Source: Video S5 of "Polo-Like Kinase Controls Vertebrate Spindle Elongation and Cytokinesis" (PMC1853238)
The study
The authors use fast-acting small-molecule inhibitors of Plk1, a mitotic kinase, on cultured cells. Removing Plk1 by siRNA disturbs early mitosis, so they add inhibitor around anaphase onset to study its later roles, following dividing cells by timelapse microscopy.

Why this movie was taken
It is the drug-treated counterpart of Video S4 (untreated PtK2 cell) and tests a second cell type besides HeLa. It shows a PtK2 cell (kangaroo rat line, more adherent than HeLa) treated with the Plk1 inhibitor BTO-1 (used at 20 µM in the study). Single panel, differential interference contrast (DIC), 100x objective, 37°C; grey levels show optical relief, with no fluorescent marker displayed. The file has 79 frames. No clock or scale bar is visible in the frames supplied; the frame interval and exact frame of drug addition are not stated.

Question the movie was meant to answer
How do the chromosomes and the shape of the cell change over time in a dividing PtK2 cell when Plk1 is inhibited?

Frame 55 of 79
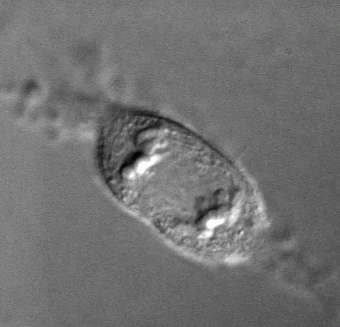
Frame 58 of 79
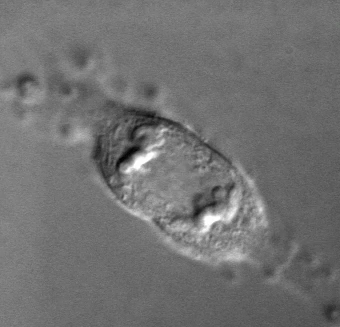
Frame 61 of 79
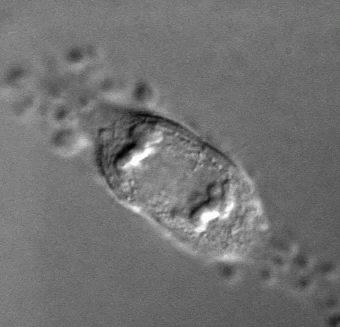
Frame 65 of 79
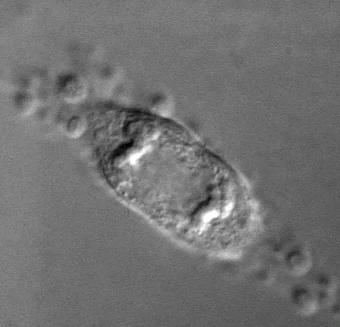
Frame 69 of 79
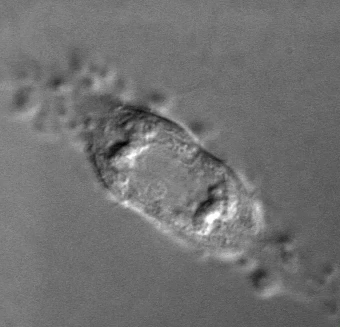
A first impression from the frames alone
Weak ingression forms on one flank, relaxes, then returns on the opposite flank. Frames: the lower flank dents by about frames 50-58 and is nearly straight by frame 61. The upper flank bends inward from about frame 65-69 and forms a notch by frames 76-79. Established: one-sided furrows occur in normal cells, but they usually persist and close. Inference: the cell may retain an excitable or residual RhoA response that reaches only one flank at a time, with weak zones competing for limited activator or myosin. Passive bending or a small tilt of the cell is an alternative.

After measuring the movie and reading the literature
Drugged dividing cell dents sides in turn
In the one kangaroo-rat cell filmed with a Plk1 blocker, one side of the cell middle dents slightly and then flattens while the other side pinches in more deeply, but the flattened side never moves back out during this, and what drives either dent was not tested.

What is missing comes first: this is 1 of 1 inhibited PtK2 cells, in one focal plane, with no marker of RhoA, myosin or adhesion. Neither repetition nor cause can be tested with these files.

The first reader saw a dent on the lower flank, its disappearance, and a notch on the opposite flank, and proposed a residual RhoA response that reaches one flank at a time. Video S7 is the same cell with GFP-tubulin and 33 more frames, so the outline could be traced in two channels. The sequence is there. The lower flank is concave by frames 56-60 (-2.2 px in fluorescence; -4.1 px in DIC at frame 58; noise 0.3 px), flatter by 64-70 (-0.9 px), and the upper flank reaches -6 px by 76-82. The first dent is small, 2-4 px on a cell about 92 px wide.

It is not a furrow that reopens. In lab coordinates the lower edge stalls at 41-42 px during frames 62-72 and does not move out; the outline flattens because the shoulders come in. The equator narrows from about 103 to 62 px by frame 88. Both flanks are concave together at frames 84-88, against strict exclusion. The midzone was nearer the lower flank at first, but still was when the upper flank began to bend, so its position does not explain the order.

Some measurements go against my reading. The second lower dent (frames 84-90) sits at a different site from the first. After frame 86 the upper edge retreats while the lower advances: 5 px in the lab frame, mostly a shift of the whole midzone, and about 3 px from the midzone since frames 74-78. The width rises to 64-65 px. A late partial seesaw is therefore possible.

The best reading is weak ingression on both flanks, out of phase. Respreading from frame 72 may help to form the upper notch. The paper reports late, reduced contraction in BTO-1 PtK2 cells; Figure S1 shows this cell with a lower dent at 20 min and an upper notch at 30 min, uncommented, and plots only width.

Of the 3 other cells seen, 0 show the sequence: the control furrows on both sides together, BTO-1 HeLa shows no clear furrow, BI-2536 HeLa a one-sided kink without a switch, by eye. One-sided furrows are known when ECT2 is placed locally. What is left as new is only the flank order in one cell.

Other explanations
(1) Respreading and blebbing shape the flanks (about 25% as main cause). For: ends spread at f72-79 as the upper notch deepens; outline goes from 167x109 px (f45) to 186x78 px (f79). Against: the lower dent starts by f50-52, before spreading. Adhesion or traction not measured.
(2) RhoA or myosin alternating or competing between flanks (first reader; about 12%). For: order of the events; late upper shallowing while the lower deepens (f84-93); lower flank nearer the midzone before it dents (46 vs 56 px, f46). Against: first dent never moves out; both flanks concave at f84-88; lower flank STILL nearer the midzone when the upper starts to bend (39 vs 47 px, f66); 1 cell. No activity marker, so untested.
(3) Tilt or focal-plane change (about 8%). Single plane, cell flattening late. Against: the two channels agree on the early events and the in-plane axis turns only about 4 degrees. Out-of-plane tilt is untested and could alter late depths.
(4) Drift or splicing: rejected (speck <=0.3 px; smooth frame differences).

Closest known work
NEAREST: PMC1853238 (source, opened): same cell, late weak contraction reported and pictured. Left as new: only which flank dents when, in 1 cell.
PMC5177604 (opened passages): local ECT2 at one equatorial region gives a unilateral furrow in human cells. Same: furrowing can be local to one flank. Differs: imposed by light, no spontaneous change of side, no Plk1 inhibitor.
PMC2680336 (opened passages): time-lapse of Plk1as cells in 3-MB-PP1; some lack furrows altogether; the retrieved passage is cut before '...ly collapsed (n = 7)'. Same: failed furrows without Plk1 activity. Differs: no flank analysis in the passages seen.
PMC4949487 (opened passages): adhesion sets furrow asymmetry, but top-bottom, in HeLa and MDCK.
PMC3672163 (opened passages): MKlp2-depleted cells with uneven RhoA; cortical oscillation suggested.
PMC3343096 (opened passages): model in which protrusive traction can start ingression in adherent cells.
PMC2680334 (opened, only its reference list seen).
PMC12013513 (abstract only): unilateral furrowing, C. elegans. PMC4905281 (abstract only): excitable Rho waves, frog and starfish.

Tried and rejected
Whole-cell threshold masks failed after f72 because they included the thin spreading ends; replaced by a local half-level edge, itself unreliable before about f44 in S7, before f54 and probably after f68 in S6; those rows are not used. Midzone proximity as the cause of the change of side: came out against. Drift, splicing and in-plane rotation: rejected. Withdrawn after recheck: that the cell 'only gets narrower' (width rises 2-3 px after f90) and that the lower flank 'resumes' at the same place (site differs). S3 kink not measured. No physical scale: S1 legend gives no bar length. 30 s per frame is inferred from Fig S1 times matched by eye to about f52 and f72.

